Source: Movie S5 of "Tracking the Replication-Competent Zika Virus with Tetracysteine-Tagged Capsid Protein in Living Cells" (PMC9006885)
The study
The authors insert a small tetracysteine (TC) tag into the Zika virus capsid protein (after amino acid 27, Natal-RGN strain, "NR-TC27"), so that it can be stained with the fluorescent biarsenical dyes FlAsH or ReAsH, and use the virus to follow capsid protein and single virus particles in living cells.

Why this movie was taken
It is part of the single-particle tracking of infection. Purified NR-TC27 particles were labelled with FlAsH (green, capsid) and the lipophilic dye DiD (red, viral envelope), incubated with cells for 10 min at 4°C, then imaged live at 37°C by confocal microscopy. The cells are, according to the text, hCMEC/D3 human brain microvascular endothelial cells expressing Lifeact-EGFP; the movie legend does not name them. It attributes green to FlAsH and does not mention Lifeact. Single panel; the grey background is not explained (probably transmitted light). 21 frames; frame interval and scale are not stated for this movie.

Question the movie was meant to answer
How do the capsid and envelope signals of a single virus particle move, and how do they relate to each other over time, during infection of a cell?

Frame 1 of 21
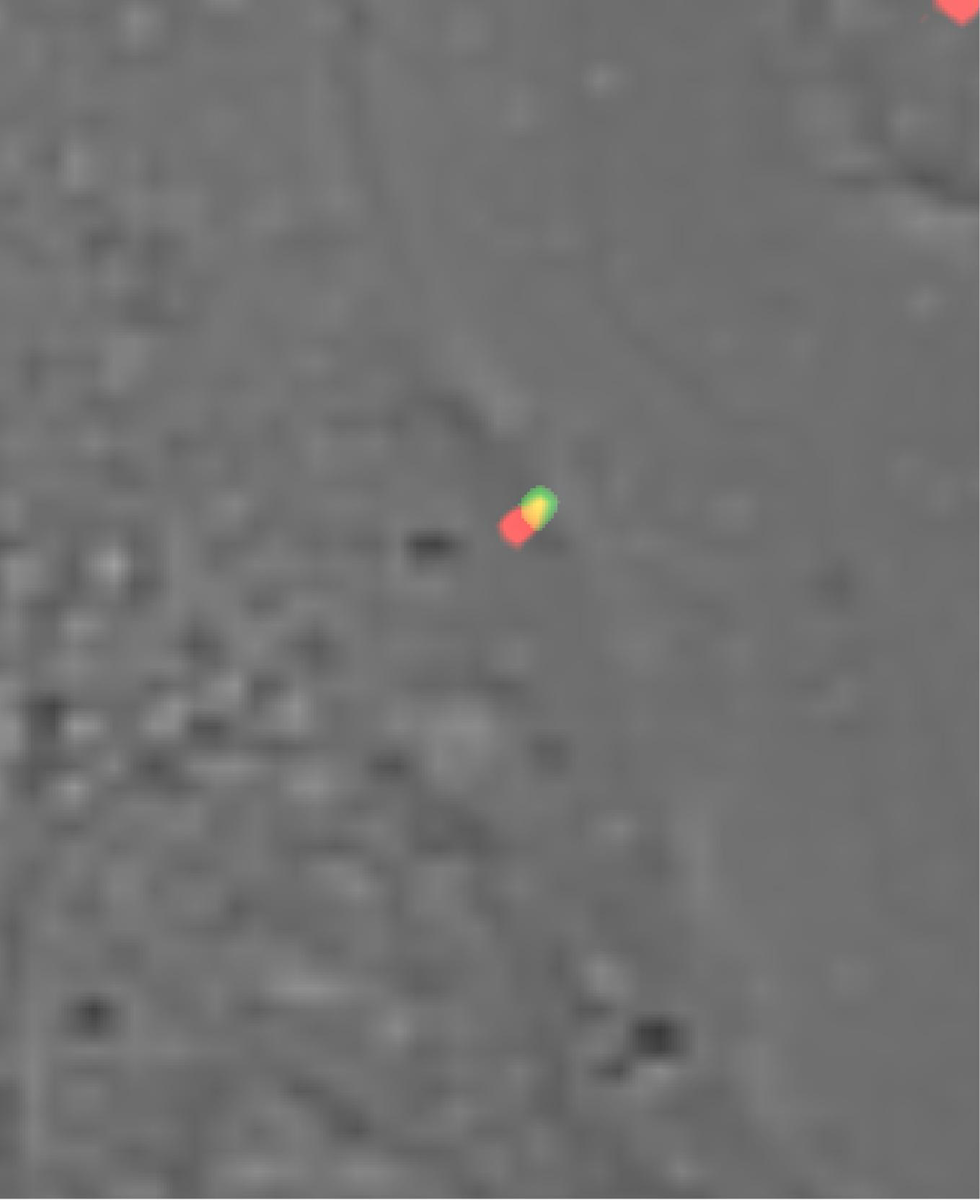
A Zika virion is a roughly 50 nm shell of envelope proteins set in a lipid bilayer around a core of capsid protein and RNA. Here FlAsH marks the tagged capsid and DiD the viral membrane. From other work, flaviviruses bind surface attachment factors, enter largely by clathrin-mediated endocytosis and reach endosomes, where acid makes the envelope protein fuse the viral and endosomal membranes, freeing the core. Cold binding holds particles at the surface, and warming to 37°C allows uptake. The experiment asks whether capsid and envelope travel together, and where or when they part.

One particle carries both labels, with capsid and DiD partly overlapping, so it probably still has its core and membrane together. It lies near what looks like the margin of a cell, where granular cytoplasm gives way to a smoother, probably thinner or cell-free, area. It could be bound outside or already internalised; this view cannot tell. The offset between the labels is larger than a virion should allow, so it more likely reflects movement between channel exposures, misalignment or adjacent particles than uncoating. A second spot, farther off, shows only DiD: perhaps a virion with undetected capsid, or a dye aggregate.

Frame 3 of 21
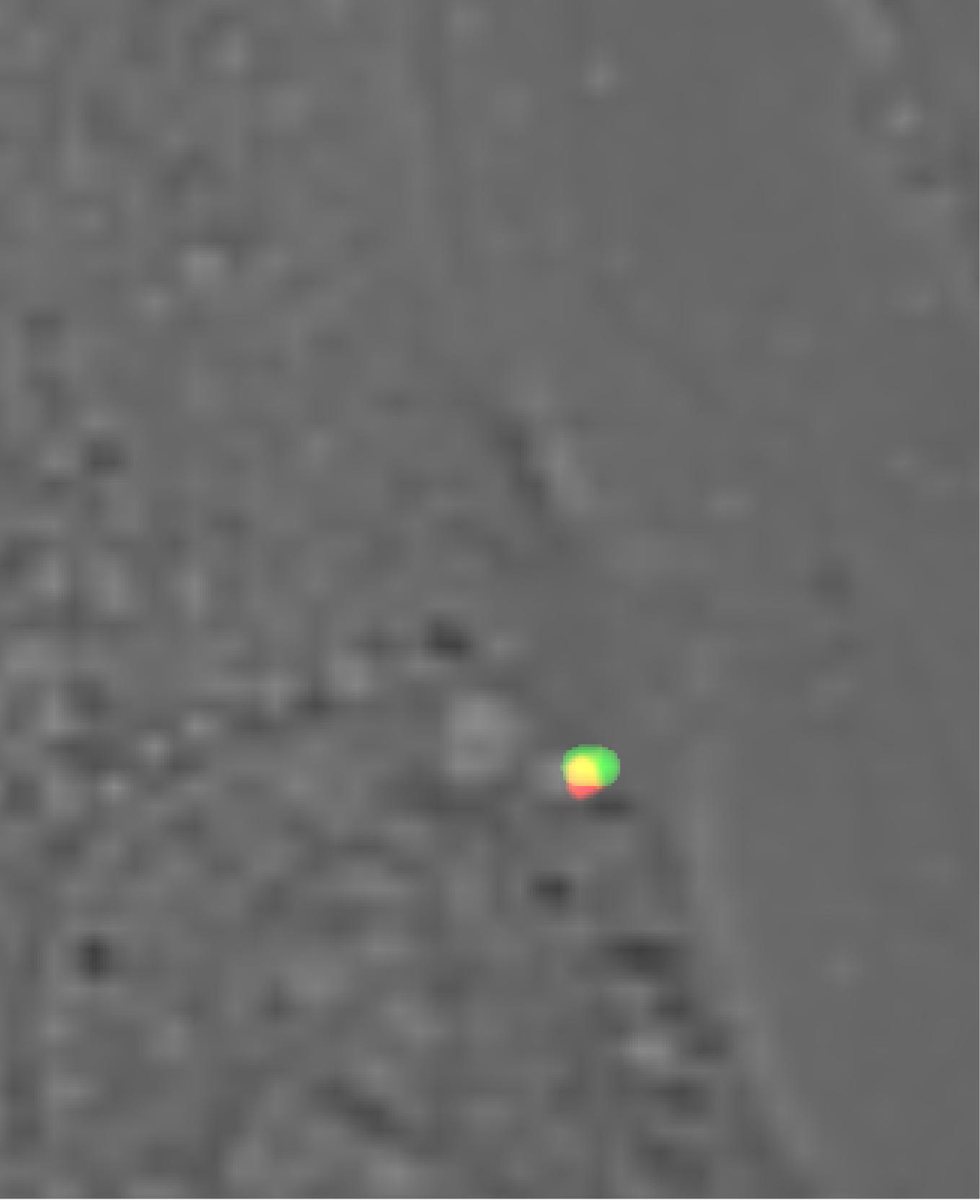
The virion is being carried along the cell with capsid and membrane still together. After a first step of little more than a micrometre, it moves about 6 µm in a single frame step, running roughly parallel to the cell margin to lie beside a rounded, vacuole-like body. That body holds its place, so the particle moved relative to the cell rather than drifting with it. The paper's wider, clocked view of this cell puts frames about 100 s apart, so the net speed is only about 0.06 µm/s. A short endosome run inside that gap could produce this step, but so could surface diffusion: dengue particles on the plasma membrane can reach diffusion constants of 0.1 µm²/s or more (PMC2592694), enough for several micrometres in 100 s.

Capsid and DiD overlap almost fully before the shift and largely afterwards, so there is no sign of uncoating. DiD lies toward the same inner, nuclear side of the capsid each time, 0.1–0.4 µm away, which points to a fixed channel misalignment more than to movement between exposures. The larger capsid spot could reflect focus or clustering. The separate DiD-only spot is no longer in view, so its fate is unknown.

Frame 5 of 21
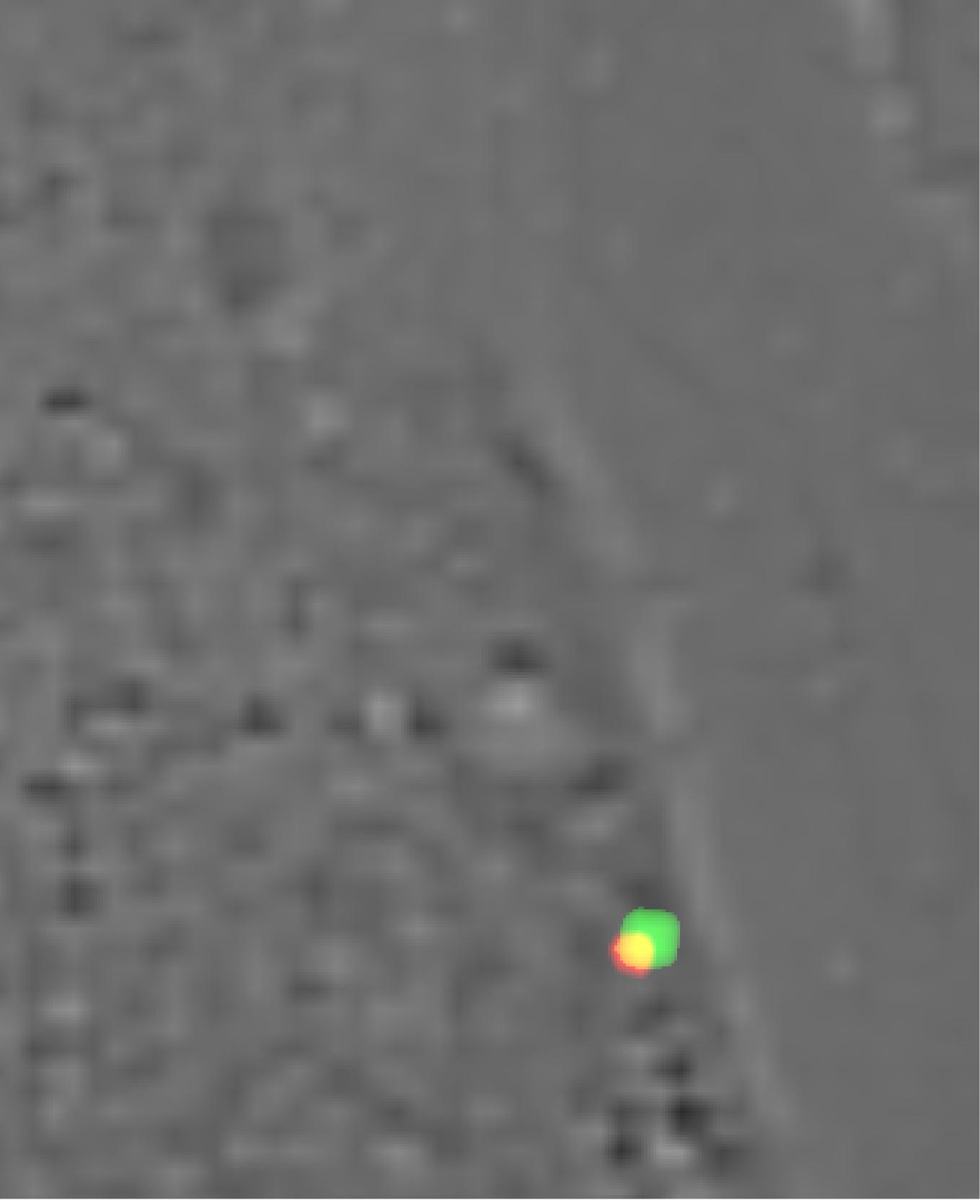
The virion keeps travelling the same way along the cell edge, capsid and membrane still moving as a unit. It covers about 2 µm in each of two successive 100 s frame steps, leaving the vacuole-like body behind and staying just inside the margin. The wider view of the same cell shows the nucleus as a large oval whose near pole lies beside that body, so the particle has passed from the cytoplasm beyond this pole into the strip between the nuclear flank and the cell edge. Three steps the same way would fit an endosome on a peripheral microtubule, but with positions only every 100 s they do not rule out diffusion in a narrow strip, actin-driven surface movement or local cytoplasmic flow: granules ahead of the particle also rearrange, while the vacuole-like body shifts only slightly. The microtubule organising centre is not visible, so the motor's direction is unknown.

The two labels overlap partly throughout, with no progressive separation that would suggest uncoating. DiD stays on the cell-inward side of the capsid signal, largely across the path rather than along it, as channel misalignment would give; several labelled objects in one carrier remain possible.

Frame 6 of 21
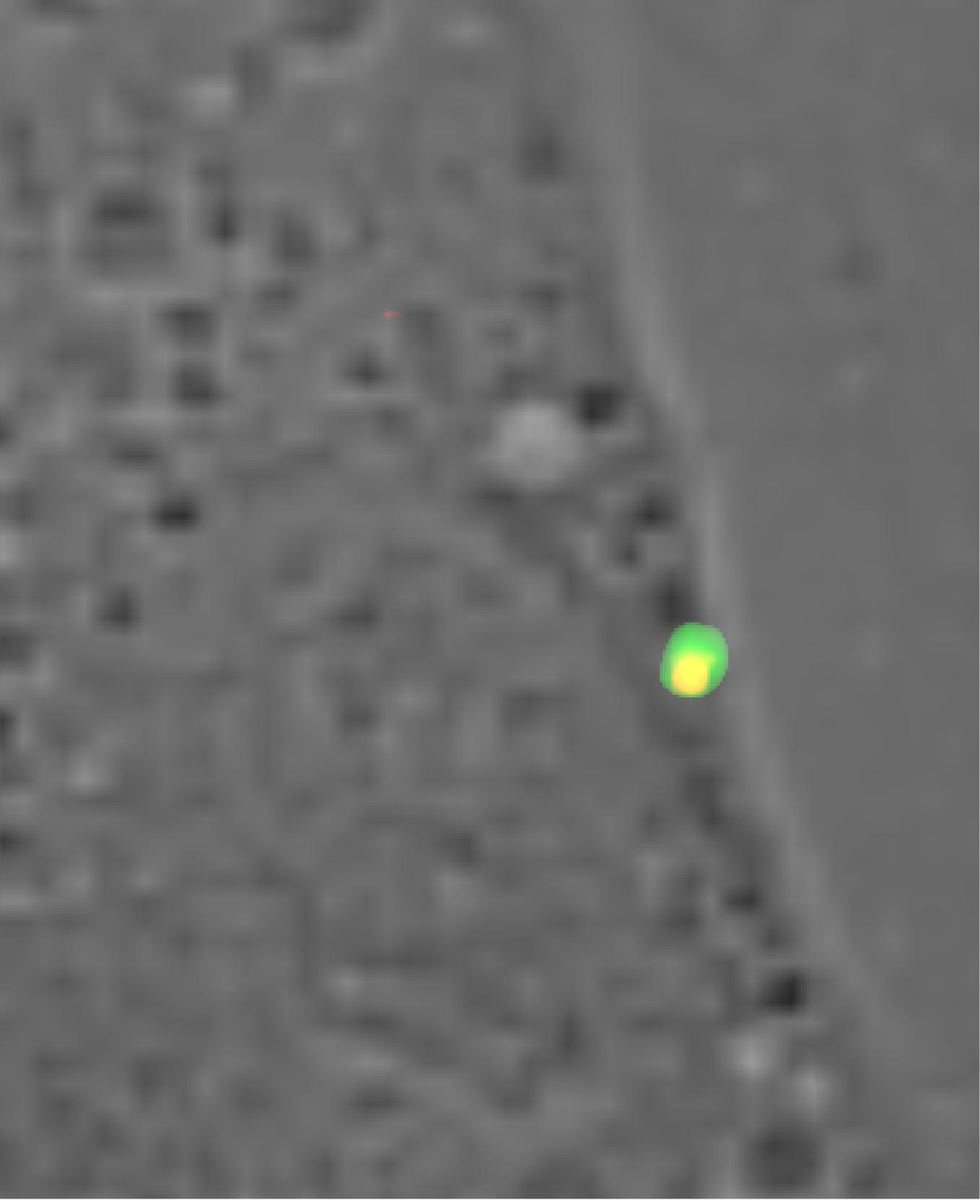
The virion has paused just inside the cell edge, beside the nuclear flank. Its large apparent displacement is mostly a shift of the whole view, because the vacuole-like body, the margin and a speck beyond the cell all move by a similar amount. Measured against these landmarks, the particle has moved only about 0.5–0.8 µm and now lies a little closer to the margin. The cytoplasmic texture has changed because an exposure is missing: by the wider view's clock, about 200 s separate this picture from frame 5, and in the omitted exposure the particle was within 0.3 µm of its frame 5 position. So the pause is real and lasts minutes. It would fit an endosome whose motors detach or stall, or that becomes tethered in the peripheral cytoplasm. It would also fit a surface-bound particle being held in place, so internalisation remains unproven.

DiD now lies wholly within the capsid signal, so core and membrane remain together with no sign of uncoating. Its small offset still points to the nuclear side, as in every earlier frame, which supports a fixed misalignment.

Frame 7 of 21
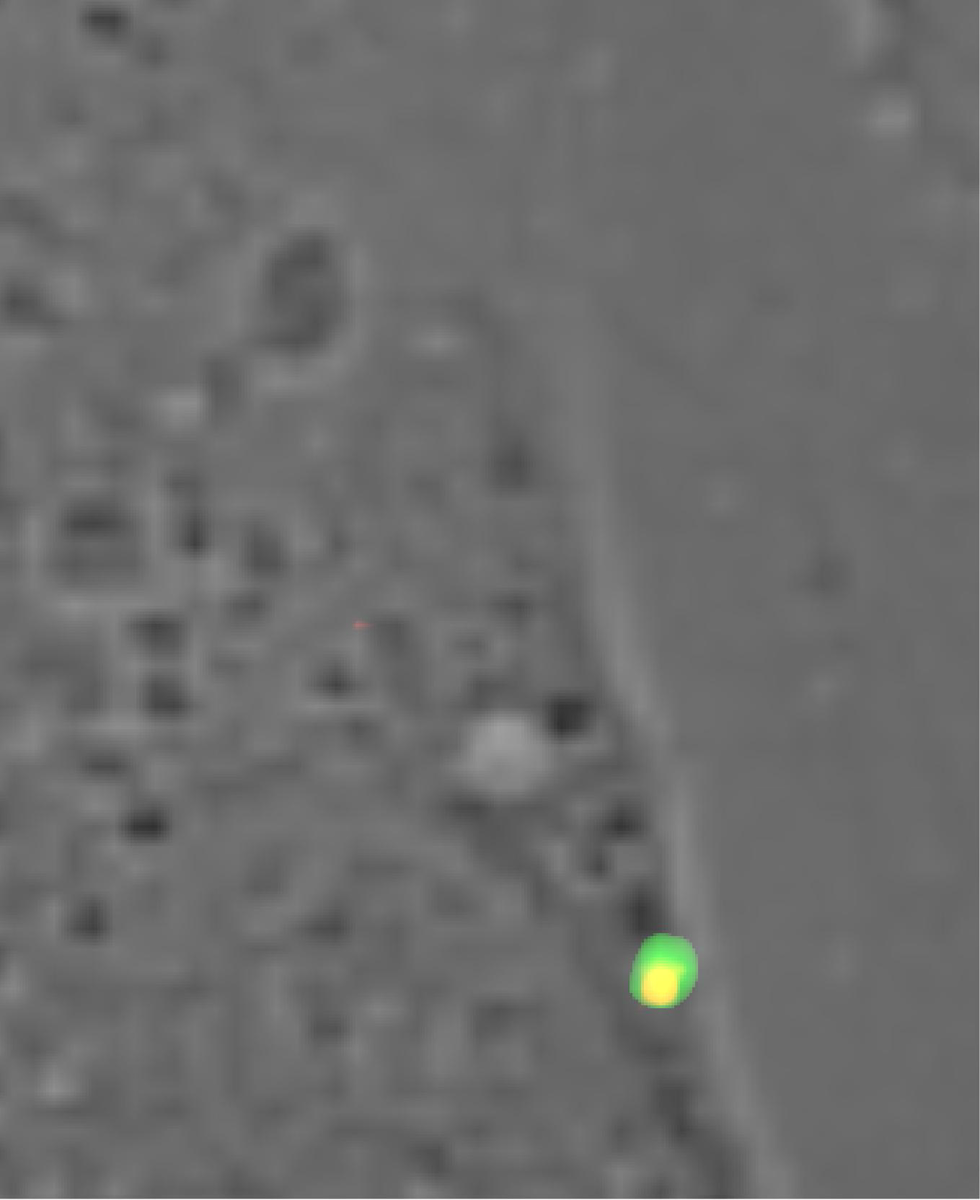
The virion shows no movement of its own here, because this is the same exposure shown again with the view reframed. The particle, the vacuole-like body, the cell margin and even the fine cytoplasmic granules all shift together by the same amount. Living granules would jitter between exposures, yet their pattern is preserved, as are the outlines of both labels and a faint DiD speck deeper in the cell. The repeat adds no new time to the pause seen at frame 6, but does not undo it, since that pause was measured against frame 5. It does show that movie frames are not all equal time steps.

Capsid and DiD keep the same overlap, but no time has passed, so this is not new evidence that core and membrane stay together. The reframing brings back a large rounded vesicle-like body farther up the cell and, across the smooth gap, structures that may belong to a neighbouring cell.

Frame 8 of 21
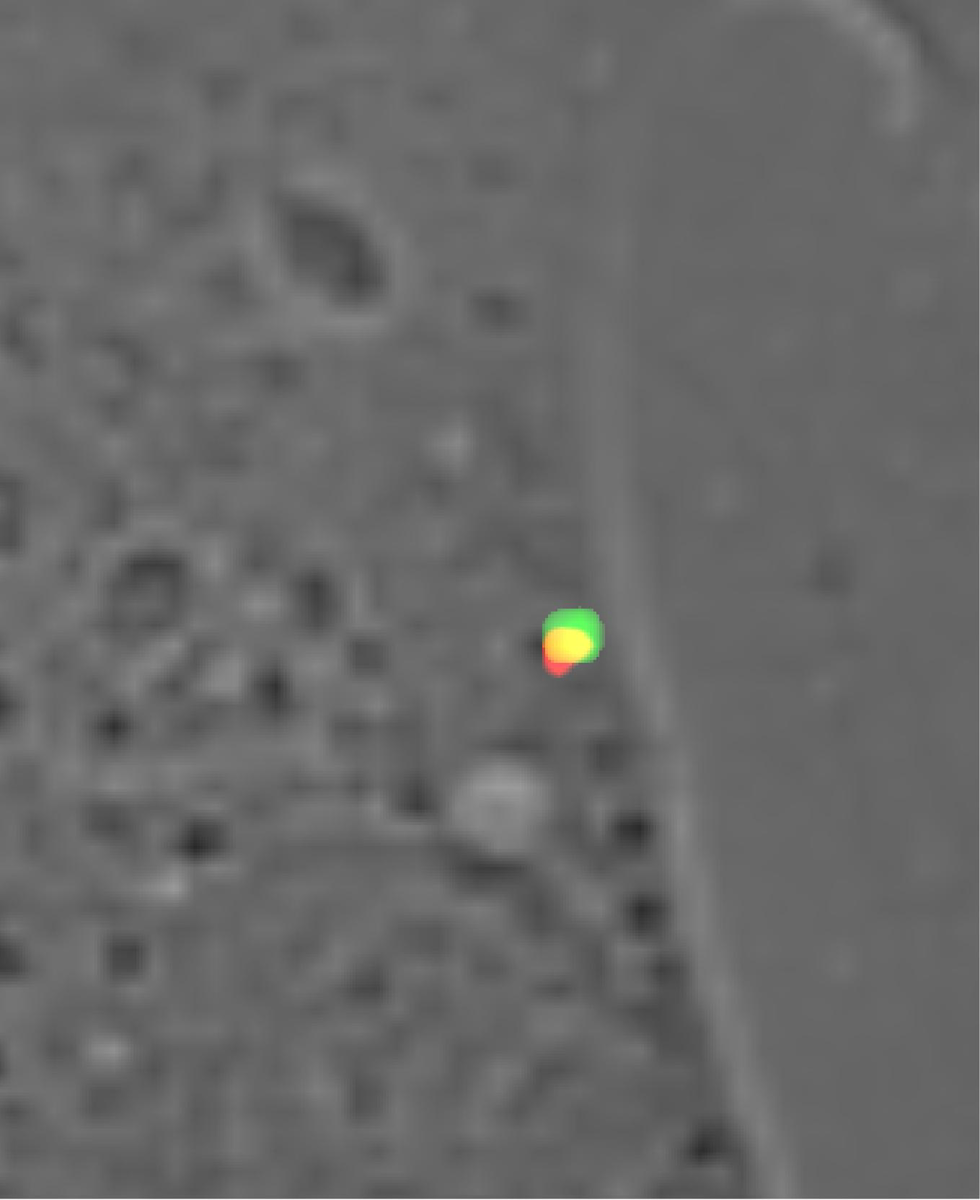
The virion has reversed course along the cell edge. It has moved about 7 µm and now lies on the far side of the vacuole-like body, beyond the nuclear pole and still just inside the margin. The margin and the speck beyond the cell stay in place, so the view has not been reframed this time. The vacuole-like body moves slightly the opposite way, so uniform cytoplasmic flow cannot explain the jump. A long return along much the same path would fit an endosome carrying both dynein and kinesin, switching direction on peripheral microtubules, though surface movement remains possible. A swap for another particle is unlikely, because the wider view shows no other double-labelled spot in this cell.

The granules are extensively rearranged, the larger vesicle-like body has shifted and changed shape, and the neighbouring cell's edge has altered, as expected for the roughly 100 s that have passed. A moving endosome could make several runs in that time, so one jump need not be one fast run.

Capsid and DiD still overlap strongly. DiD protrudes a little on the usual nuclear side, which is not evidence of uncoating.

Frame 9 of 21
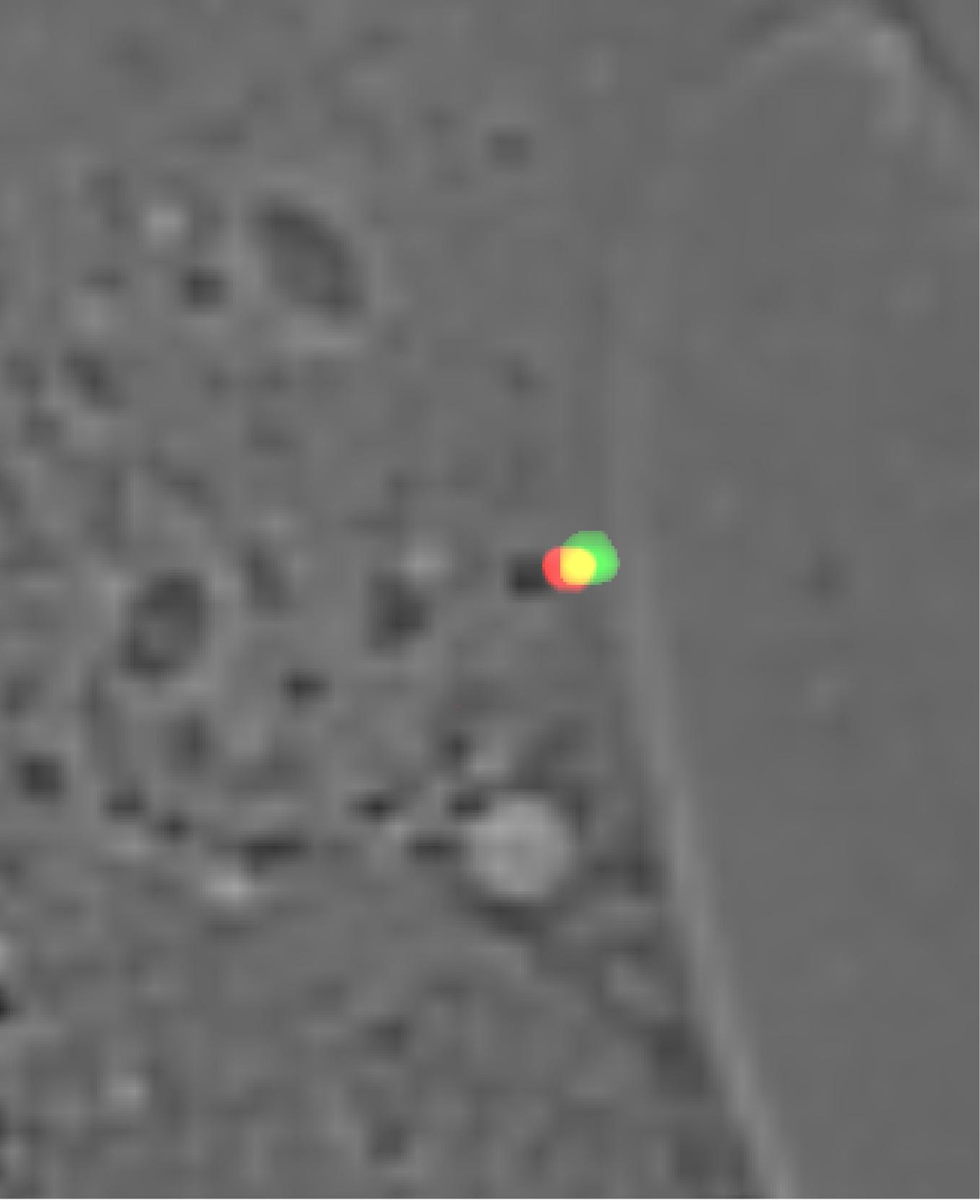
The virion carries on in its new direction, moving along the inside of the cell edge by a little less than the width of the vacuole-like body. That body shifts the opposite way, so uniform flow or reframing cannot account for the separation. Two successive steps the same way make the frame 8 reversal look more like a real change of transport direction, as on an endosome whose opposing motors trade control, though surface transport is not excluded.

A dark granule lies against the particle's cell-inward side, where a fainter one was partly visible before. If it is the same body, it may be the carrier or an organelle moving with it, which would favour internalisation. In such crowded, rearranging cytoplasm, it could also be a chance neighbour.

Capsid and DiD still travel together but overlap less, with DiD about 0.4 µm toward the granule and the cell interior. The offset is no larger than in frame 1 and lies on the same inner side as in every frame so far, so it probably reflects fixed misalignment plus some movement between exposures, or several labelled objects, rather than uncoating.

